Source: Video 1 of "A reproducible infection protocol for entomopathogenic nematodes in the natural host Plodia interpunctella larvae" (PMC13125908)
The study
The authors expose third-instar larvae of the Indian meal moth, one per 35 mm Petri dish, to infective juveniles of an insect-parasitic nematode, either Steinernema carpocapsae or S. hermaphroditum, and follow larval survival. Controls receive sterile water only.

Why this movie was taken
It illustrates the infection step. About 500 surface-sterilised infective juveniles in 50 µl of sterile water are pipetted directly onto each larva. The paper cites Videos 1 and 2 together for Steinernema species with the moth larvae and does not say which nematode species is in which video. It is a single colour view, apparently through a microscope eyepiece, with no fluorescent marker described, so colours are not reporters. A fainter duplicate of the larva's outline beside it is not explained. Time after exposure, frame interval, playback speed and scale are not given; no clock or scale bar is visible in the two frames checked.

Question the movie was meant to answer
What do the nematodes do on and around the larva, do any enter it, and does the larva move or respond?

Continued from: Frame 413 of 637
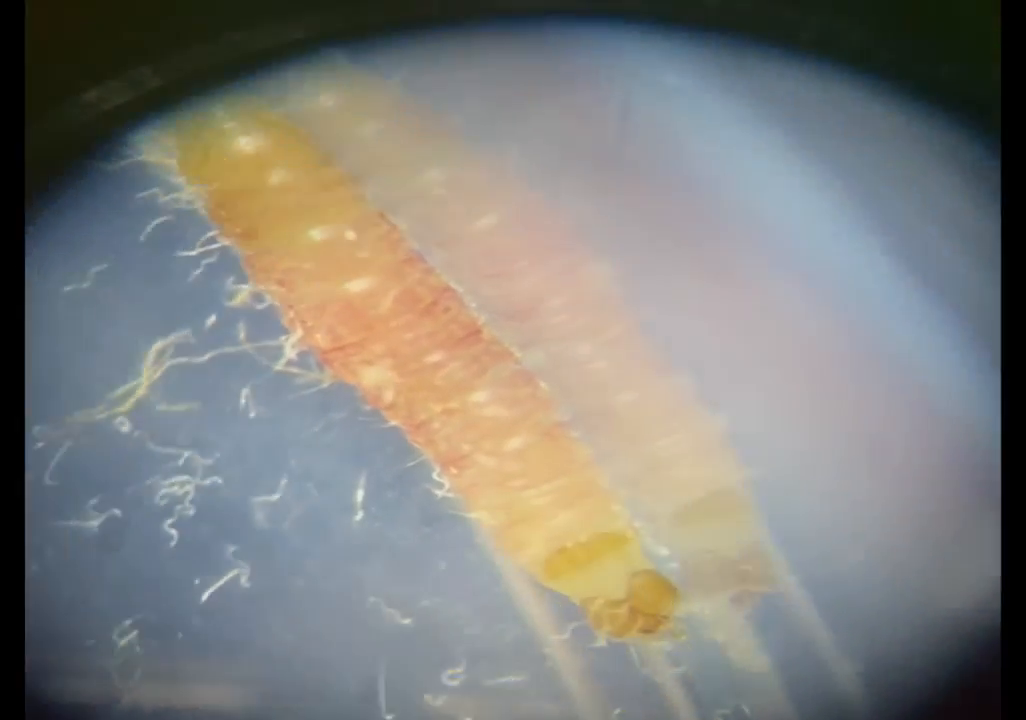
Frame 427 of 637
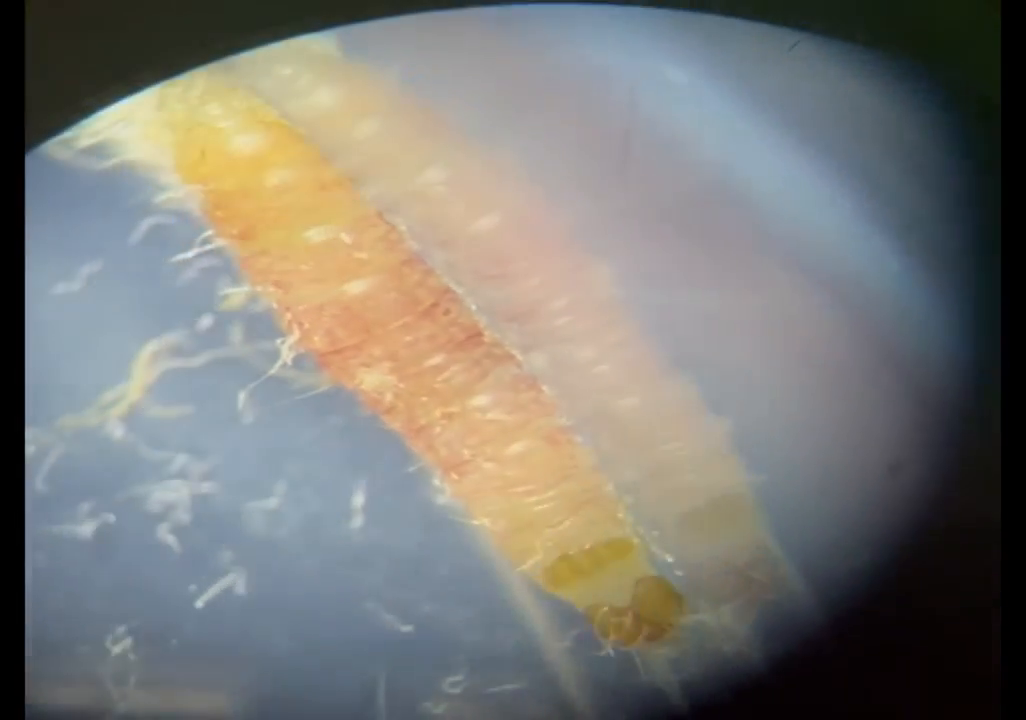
The encounter remains mostly quiet, but one strand at the mid-flank knot now reaches from the cuticle to the pale clump just off it. This fits a juvenile stretching out while its other end stays among its neighbours at the host, as seen there earlier. Focus has shifted, blurring and doubling many worms in the water, so the strand may partly have come into clearer view. For the same reason, the outermost cluster's broader outline does not show renewed bending.

At the end opposite the head, the visible area shifts to show a dense, pale fringe of threads beside the trunk. This supports the view that the tangle had only been cut off, not lost into the larva. It is probably worms mixed with setae or silk, and cannot be linked to the anus.

The head, neck band, shield and trunk folds keep their arrangement, with no defensive movement. No entry is seen.

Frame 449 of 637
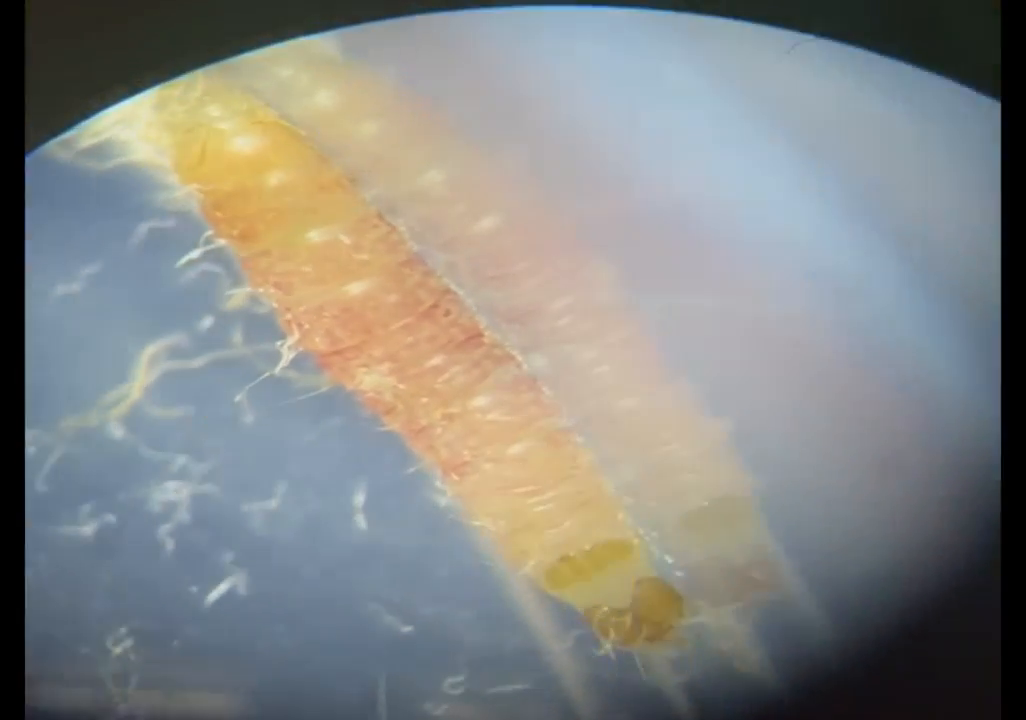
Slow bending continues at the host, while the caterpillar still does not respond. Off the flank toward the end opposite the head, an arched juvenile straightens its longer arm and sharpens its bend, turning the arch into a hook. At the mid-flank knot, the strand stretching from the cuticle ends in a thinner, straighter tip that meets a small bent worm just off it; that worm's farther limb is only faint because it lies out of focus, so it has not gone. The strand fits a juvenile straightening its free end while staying anchored among its neighbours. The fine straight thread beside it keeps its line, again favouring silk or a seta.

Elsewhere, the outermost cluster, the hooked slanted juvenile and the worms near the head nearly hold their postures and places. None moves toward the mouth, so staying close to the host has not become a visible approach to that entry route.

The larva's head lobes, shield and trunk folds keep their spacing, with no biting, head turn or body-wall wave. The brightening beyond its far flank is a change in the eyepiece view, not a host response. No entry is seen.

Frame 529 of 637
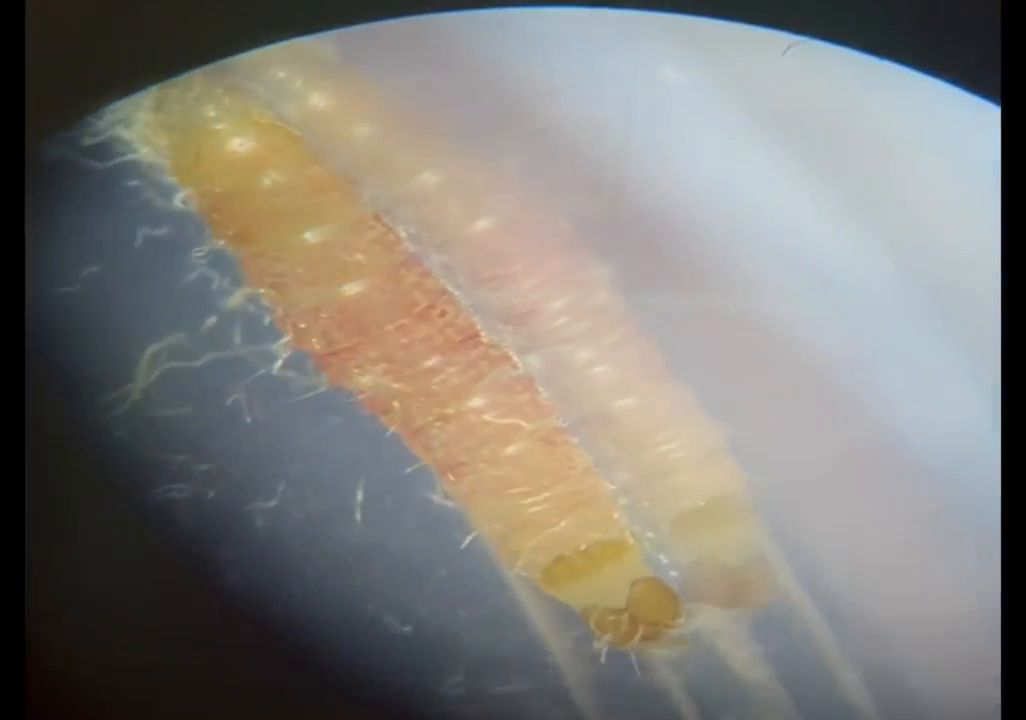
Juveniles at the host become plainly active while the caterpillar lies still. Off the flank toward the end opposite the head, one worm folds slowly in half: its hook closes into a narrow inverted V about halfway through, then reopens into a long-armed hook by the end. Opposite bends about one point in the same worm show its muscles working in both directions. Beside it, extended strands at the cuticle draw into shorter curls and a closed loop. At the mid-trunk tuft, a long straight thread extends over the cuticle toward the head and others shift around it, and a short worm standing from the flank edge swings about its base. All stay in contact or nearby; none travels along the host.

The wavy cluster in the water keeps much of its form until the eyepiece's darkening edge hides it, so the emptier water does not mean that worms have left or entered the larva. The long strand at the mid-flank knot fades late as the shadow arrives, so its withdrawal cannot be claimed.

At the mouth end, a small fork of pale threads changes shape, so it probably includes a juvenile, while a longer straight thread beside it holds; neither moves inward. The head lobes, shield and trunk folds hold their arrangement, with no grooming or contraction. Stillness despite this contact fits weakness or death, but also rest. No entry is seen.

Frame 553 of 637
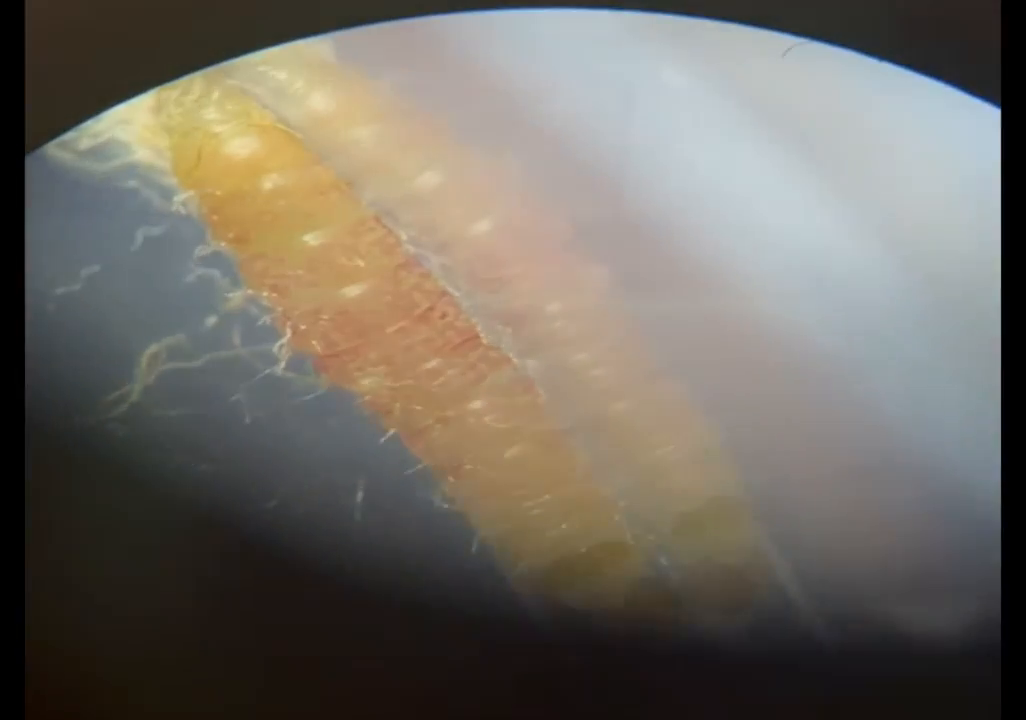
The juveniles keep their places around a caterpillar that still does not respond, with small changes at the cuticle. The wavy worms off the flank toward the hind end keep nearly the same bends, but a closed loop at the cuticle there loosens into a fold. On the mid-trunk, the long thread running from the tuft toward the head bends into a gentle curve, and a short worm at the flank edge stays standing into the water. Contact is therefore still active, at a pace that shows little in so few frames.

Toward the hind end, looped pale threads form a dense mass beside the trunk and seem to lie over the cuticle. They become easier to see as the lit area shifts, so worms are not shown gathering there. Juveniles probably make up part of the mass, with silk or setae possible, but the anus is not visible and entry through it cannot be judged.

The larva's head, shield and trunk folds hold their arrangement until shadow covers the head. The straight thread and the fork at the mouth end are still outside when last lit, a few frames before the end. The fading head is not withdrawal, but the mouth can no longer be checked. No entry is seen.

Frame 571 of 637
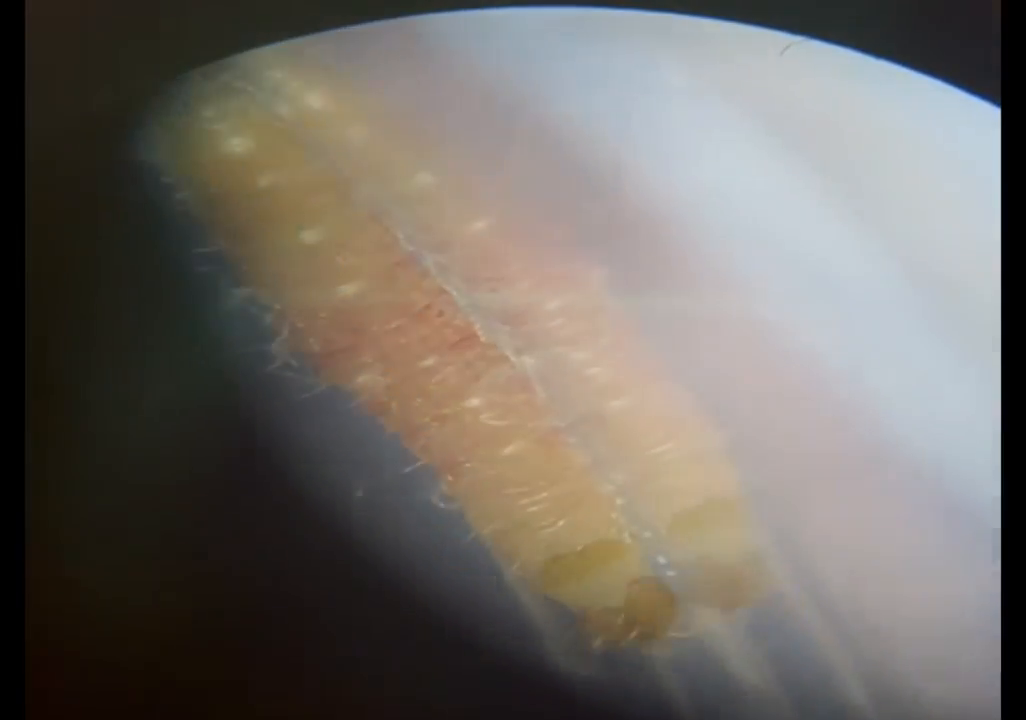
One juvenile on the flank toward the hind end uncurls quickly while the caterpillar still does not respond. Its thread, folded against the cuticle, rises and then opens within about eight frames into a long strand reaching into the water, where its tip meets a neighbouring worm before shadow covers that region. This fits a worm straightening with one end still at the host, and it is the fastest clear movement so far. The wavy worms farther out and the looped mass by the hind end change less until they darken, so their disappearance is not departure or entry.

The head returns dimly as the lit area shifts, with its lobes, neck band and shield arranged as before, so it had not withdrawn. At the mouth end the forked threads are faintly visible outside, but the longer straight thread that stood beside them cannot be made out; the light is too poor to say whether it has moved. No biting, contraction or entry is seen, and rest, weakness or death remain possible.

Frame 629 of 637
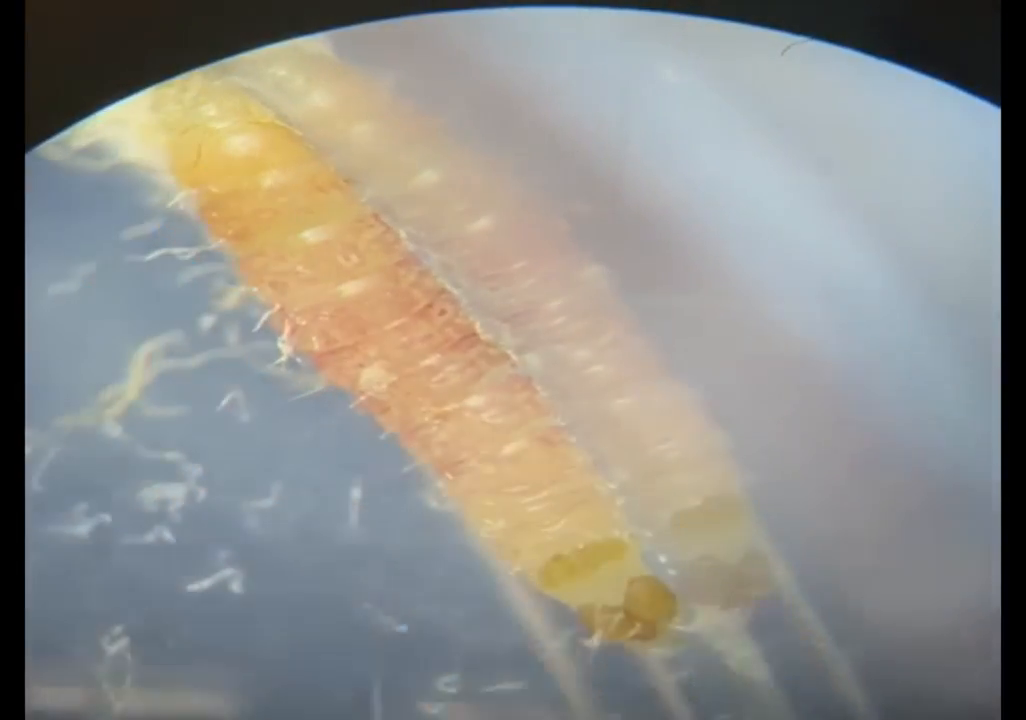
The juveniles remain gathered around the caterpillar and have gone on moving in the shadow. As it lifts, worms reappear in the water and at the hind end, so most had been hidden rather than lost, but several return in new shapes: the outermost cluster has a separate arched worm beside it, and a rod-like juvenile has swung to a shallower slant, turning a little further before it stops. A bent juvenile just off the mid-flank opens into a wider V, then draws its arms closer. At the flank beside the knot, a worm pressed to the cuticle swings its free end outward into the water, through at least 30°, its base fixed at the host. The mid-trunk tuft is now a compact clump without its long threads.

At the mouth end, the straight thread that stood there until the shadow is absent in good light, and the fork beside it has a new arm toward the flank. A seta would not vanish, so it was probably a juvenile that moved; whether it left, sank from view or went toward the mouth happened unseen.

The larva's head, shield and trunk folds hold their arrangement, with no biting, curling or body-wall wave. No entry is visible, but here it cannot be excluded, and rest, weakness and death remain indistinguishable.

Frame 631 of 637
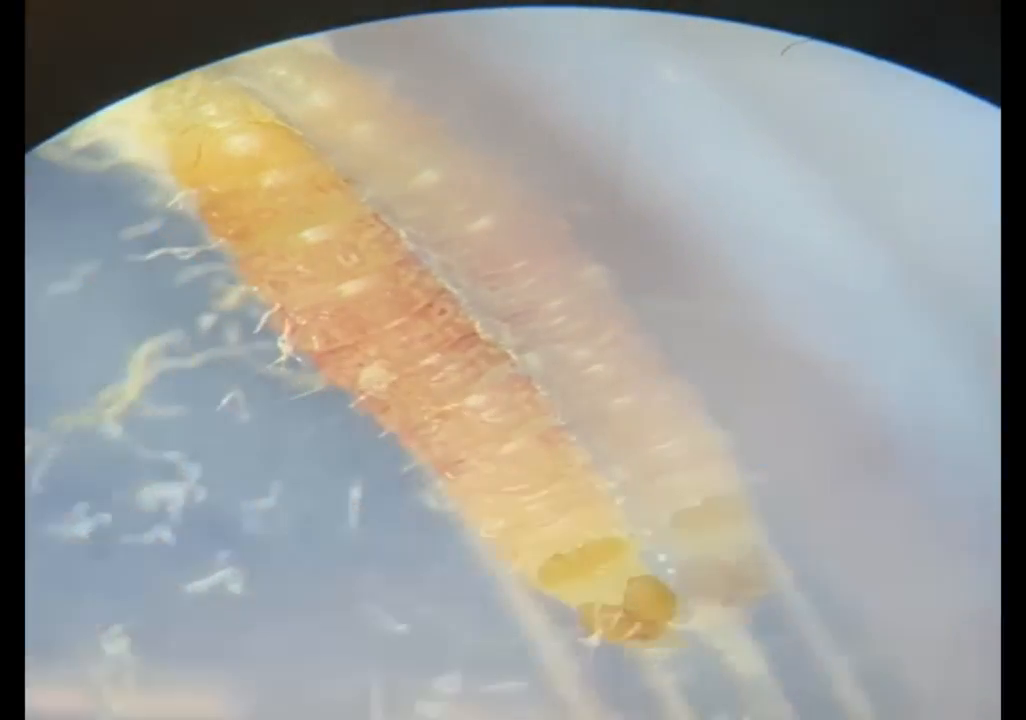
The encounter does not visibly advance over these two frames: the juveniles stay around the caterpillar in the same postures, and the host does not respond. The strand reaching outward from the flank, the small knot at the mid-flank cuticle and the bent juvenile just off it all keep their forms. Worms in the water near the head look paler and less distinct, but the whole view brightens and loses contrast, so this is not departure or straightening. As in the earlier two-frame comparison, so short an interval cannot separate resting worms from slowly bending ones.

The larva's head lobes, neck band, shield and trunk folds keep their spacing, and the short pale projections at the mouth end stay outside. The lighter shield and head follow the same brightening, not a change in the cuticle. No entry is seen, and the larva's condition remains unresolved.

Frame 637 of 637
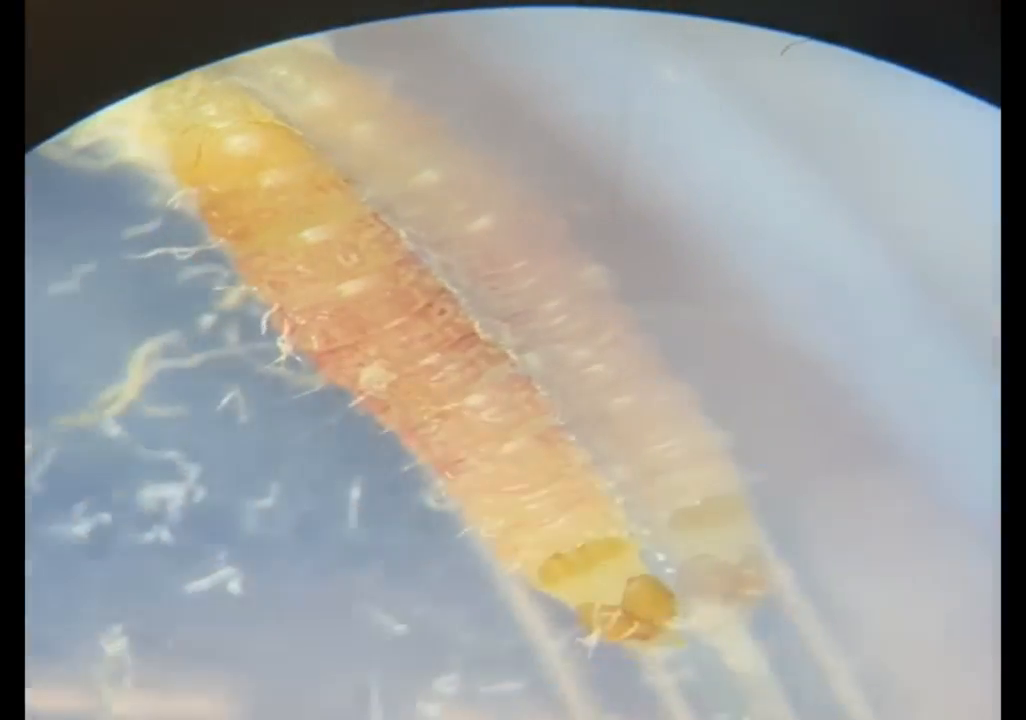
The movie ends with the juveniles still moving at an unresponsive caterpillar. The strand that had reached out from the flank beside the knot swings part of the way back toward the cuticle over these few frames and takes on a wavy outline, its base still fixed at the host. Focus sharpens here, but the tip itself changes place, so the worm is bending. The bent juvenile off the mid-flank, the wavy worms in the water and the knot at the cuticle keep nearly their shapes. Threads at the mouth end show no inward movement.

The larva's head, shield and trunk folds stay fixed. The fainter outline beside it repeats the same head and shield, so it is probably a reflection rather than a second host.

Overall, the movie shows live juveniles that hold the host or stay near it and slowly swing, fold and uncurl, with no visible entry, grooming or contraction. Entry on a hidden surface, in the shadowed frames or outside the recorded period remains possible, and the larva's stillness cannot separate rest, weakness and death.

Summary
Infective *Steinernema* juveniles are non-feeding, bacteria-carrying worms that, in other work, seek a host opening, enter and release *Xenorhabdus* into the insect's blood. Here they already surround an extended *Plodia* larva at frame 1. The real time is unknown, so only frame numbers can be given. One long juvenile in the water swings about its hooked end through roughly 75° between frames 1 and 273, then stops; this is posture change in place, not swimming. Threads around a fixed clump on the mid-trunk spread and shift between frames 115 and 357, which setae would not do, so some are probably worms in contact with the cuticle. Slow bending continues through frames 365–449, though it looks quiet over short intervals. At the host, one worm folds in half and reopens (449–529), one uncurls within about eight frames (557–565), and one swings out from the cuticle and partly back (601–637). The head is in view from frame 365. The larva's folds, shield and head keep their arrangement through frame 637; distances between trunk marks keep their proportions to about 1%, with no visible grooming, curling or contraction.

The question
The movie answers this partly. It clearly shows juveniles gathered and bending around the host (frames 1–81, 449–565, 601–637), and probably working at its cuticle (195, 289 and 601–637). None is seen travelling to the mouth or entering. However, a straight thread at the mouth end, present from frame 365 to 547, is gone when the light returns (585–637). It was probably a juvenile that moved, and its fate was hidden by shadow, so entry cannot be excluded; the anus is not identifiable. The larva shows no active response. Its stillness does not separate rest, weakness, effects of wetting and death. The nematode species and any infection outcome cannot be determined.

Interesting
1. The larva stays motionless despite sustained contact. It could be dying, or reversibly immobilised if water blocks its spiracles. Confidence in the stillness is high, in any cause low. Film water-only controls, touch the larvae, record heartbeat and test recovery after drying.

2. The juveniles move slowly and out of step: the long worm stops as flank worms continue, and one lone wavy worm keeps its form whenever lit, so it may be resting or dead. *S. carpocapsae* juveniles can enter a quiescent period at 20 °C or below (PMC7109026), and can stand on their tails while host-seeking (PMC10393159), which the worms anchored at one end resemble; both links are guesses here. Confidence is high that activity differs between worms, low about why. Track single worms in time-stamped movies at controlled temperature and oxygen, with a live larva, a dead larva or no host.

3. Worms persist at the mid-flank knot, near the hind end and probably at the mouth end, where threads rearrange under shadow. They may favour these sites for grip or host cues, but silk or setae could trap them. Confidence is low. Label juveniles fluorescently, keep the head evenly lit, map contacts against spiracles, mouth and anus, then dissect larvae to count worms inside.

